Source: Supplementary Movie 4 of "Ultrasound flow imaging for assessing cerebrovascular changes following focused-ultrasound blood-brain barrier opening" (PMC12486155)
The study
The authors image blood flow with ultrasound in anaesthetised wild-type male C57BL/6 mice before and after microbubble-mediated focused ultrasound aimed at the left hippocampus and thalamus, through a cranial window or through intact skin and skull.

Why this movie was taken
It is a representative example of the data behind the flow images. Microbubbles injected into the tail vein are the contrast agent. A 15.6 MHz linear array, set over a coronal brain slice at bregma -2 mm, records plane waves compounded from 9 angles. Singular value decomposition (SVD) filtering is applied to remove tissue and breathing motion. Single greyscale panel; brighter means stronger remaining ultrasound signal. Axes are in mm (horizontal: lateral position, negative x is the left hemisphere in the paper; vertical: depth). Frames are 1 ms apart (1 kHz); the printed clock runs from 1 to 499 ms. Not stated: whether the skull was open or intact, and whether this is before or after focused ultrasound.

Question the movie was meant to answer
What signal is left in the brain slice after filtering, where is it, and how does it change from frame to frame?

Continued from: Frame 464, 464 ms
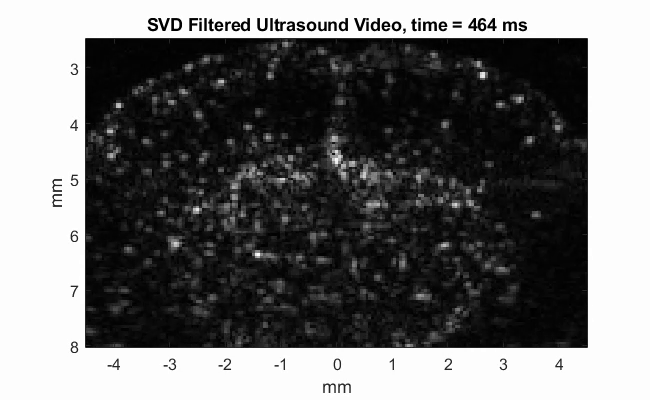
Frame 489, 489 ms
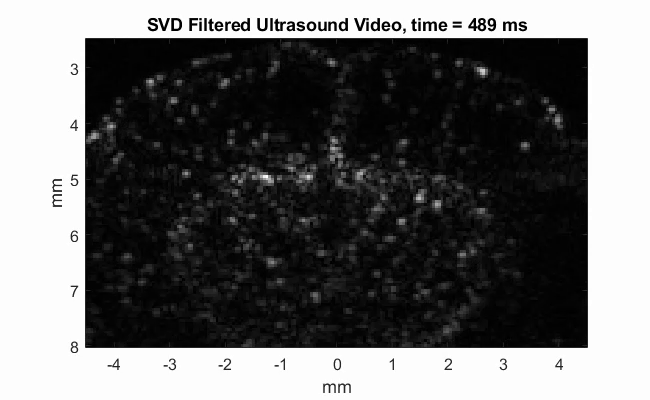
Bubble-carrying blood continues along the hippocampus–thalamus border, and a likely branch becomes better supported. Below the right arm, about 0.7–0.8 mm lateral to the midline, echoes cluster by 481–485 ms, and at 489 ms they form a faint curve bending deeper and back toward the midline. It retraces the course seen at 432–443 ms, so this is probably one fixed branch. The right oblique vessel runs almost unbroken from the midline base at 477 ms; by 489 ms the left arm dominates, with no travelling sequence between them.

Around the thalamus, lateral and deep edges form a nearly complete oval at 472–477 ms, then the right deep edge outlasts the left. On the left deep edge one echo slides about 0.3 mm toward the brain base in 25 ms, near 12 mm/s, so perithalamic vessels explain the oval better than residual pulse motion.

In left thalamus, the flat row's leading bubble travels on outward until about 470 ms, then dims as the row breaks up. In lateral right cortex, one echo moves about 0.1 mm deeper, near 4 mm/s, continuing a drift that began before 464 ms, possibly down an arteriole. Nothing indicates altered perfusion.

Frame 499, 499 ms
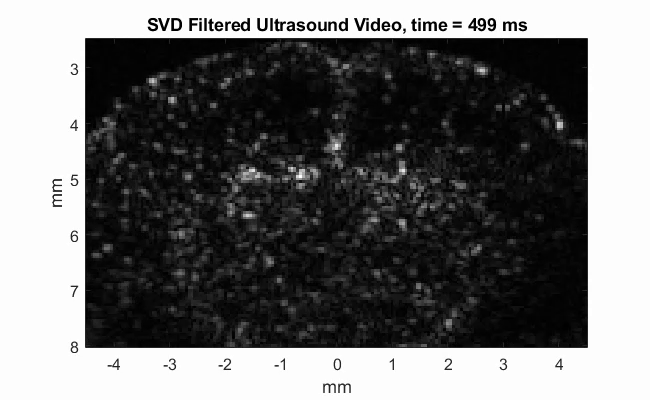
Bubble-carrying blood still circulates through the same fixed network, and the right descending branch gains its clearest support. The midline base lights continuously into the right medial arm at 491–492 ms. The arm shows farther outward at 494 ms, and by 496 ms the branch curves down and back toward the midline, to about 5.9 mm deep. This order resembles a filling front, but covering nearly 2 mm in 5 ms would need over 300 mm/s, the branch was already faintly visible at 489 ms, and individual echoes on it earlier rose toward the arm, the opposite way. Occupancy and interference along connected or closely overlapping vessels are likelier.

By 497–499 ms, fine grain spreads through hippocampus and thalamus, obscuring that branch and the perithalamic oval, whereas the left arm and upper midline base stay recognisable. Capillaries could not fill so quickly, so rescaling, residual motion or noise near the end of the filtered recording is likelier. The persistent echo near the right dorsolateral surface holds position, arguing against a large tissue shift. Altered perfusion remains unsupported.

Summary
The brain's blood supply runs through a fixed network. Pial vessels exchange blood with cortex through penetrating vessels, and deeper vessels serve hippocampus and thalamus. Microbubbles stay in plasma, so their echoes sample flowing blood.

From 1 to 499 ms that network kept its layout while its echoes flickered. Brightness hopped between the midline vessel and the arms at the hippocampus–thalamus border within milliseconds, too fast for blood to travel, so bubble interference and occupancy probably explain it. Each frame is displayed relative to its own peak, which accounts for frame-wide dimming at 67, 103 and 417 ms.

Beneath the flicker the flow had direction. Bubbles rose in thalamic branches on both sides (roughly 6–13 mm/s), moved along both arms toward the midline (roughly 7–20 mm/s) and climbed the midline trunk. In right cortex successive bubbles rose at about 3–6 mm/s; the clearest, from about 140 ms, faded near the surface by 422 ms. Lateral pial bubbles moved toward the midline at about 10 mm/s. These are in-plane speeds. The movie shows no interpretable change in perfusion or vessel calibre, and it cannot test barrier opening.

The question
The signal left after filtering is mostly bubbles moving in fixed vessels. It concentrates in the midline vessel and hippocampus–thalamus arms (1, 103, 236 ms), with weaker echoes along the brain surface, interhemispheric midline, cortex, thalamus and a perithalamic oval. Bubbles travel along the oval toward the brain base, so it is probably vascular (299–351, 464–489 ms). The line near 7.1 mm (229, 417 ms) remains vessel or tissue boundary, and the late grain (497–499 ms) may be noise. Between frames, brightness changes much more than position; over tens of milliseconds many echoes move measurably along their vessels. The layout matches the vessel map in the paper's Supplementary Movie 1, made through a cranial window, so this recording probably was too; before or after focused ultrasound remains unknown.

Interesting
First, flow converging from both sides on one midline trunk is what veins do. In other work thalamic blood drains through the thalamostriate vein and great vein of Galen [PMC3907580], and branches of the longitudinal hippocampal vein enter the upper hippocampus and the thalamus below it [PMC5742197]. I am fairly confident of the direction, less of the names, because overlapping vessels can look connected in a slice of finite thickness. Three-dimensional localisation ultrasound with cleared-brain angiography would settle it.

Second, the deep edges flow the other way, toward the brain base. They could be arteries or a separate venous route. Signed Doppler over several heartbeats, looking for pulsatile speed, would help; this half-second gave no reliable pulse signal.

Third, medial cortex stays quiet on both sides above strong deep echoes, and the accumulated map in Supplementary Movie 1 also shows few vessels in much of it, most clearly on the right. Its blood may run mostly in small, slow vessels whose signal is filtered out, few larger vessels may cross the plane, or signal may be lost locally. The quietness is clear, its cause uncertain; it does not show low perfusion. Varying the SVD cutoff and comparing capillary density histologically would help separate these.

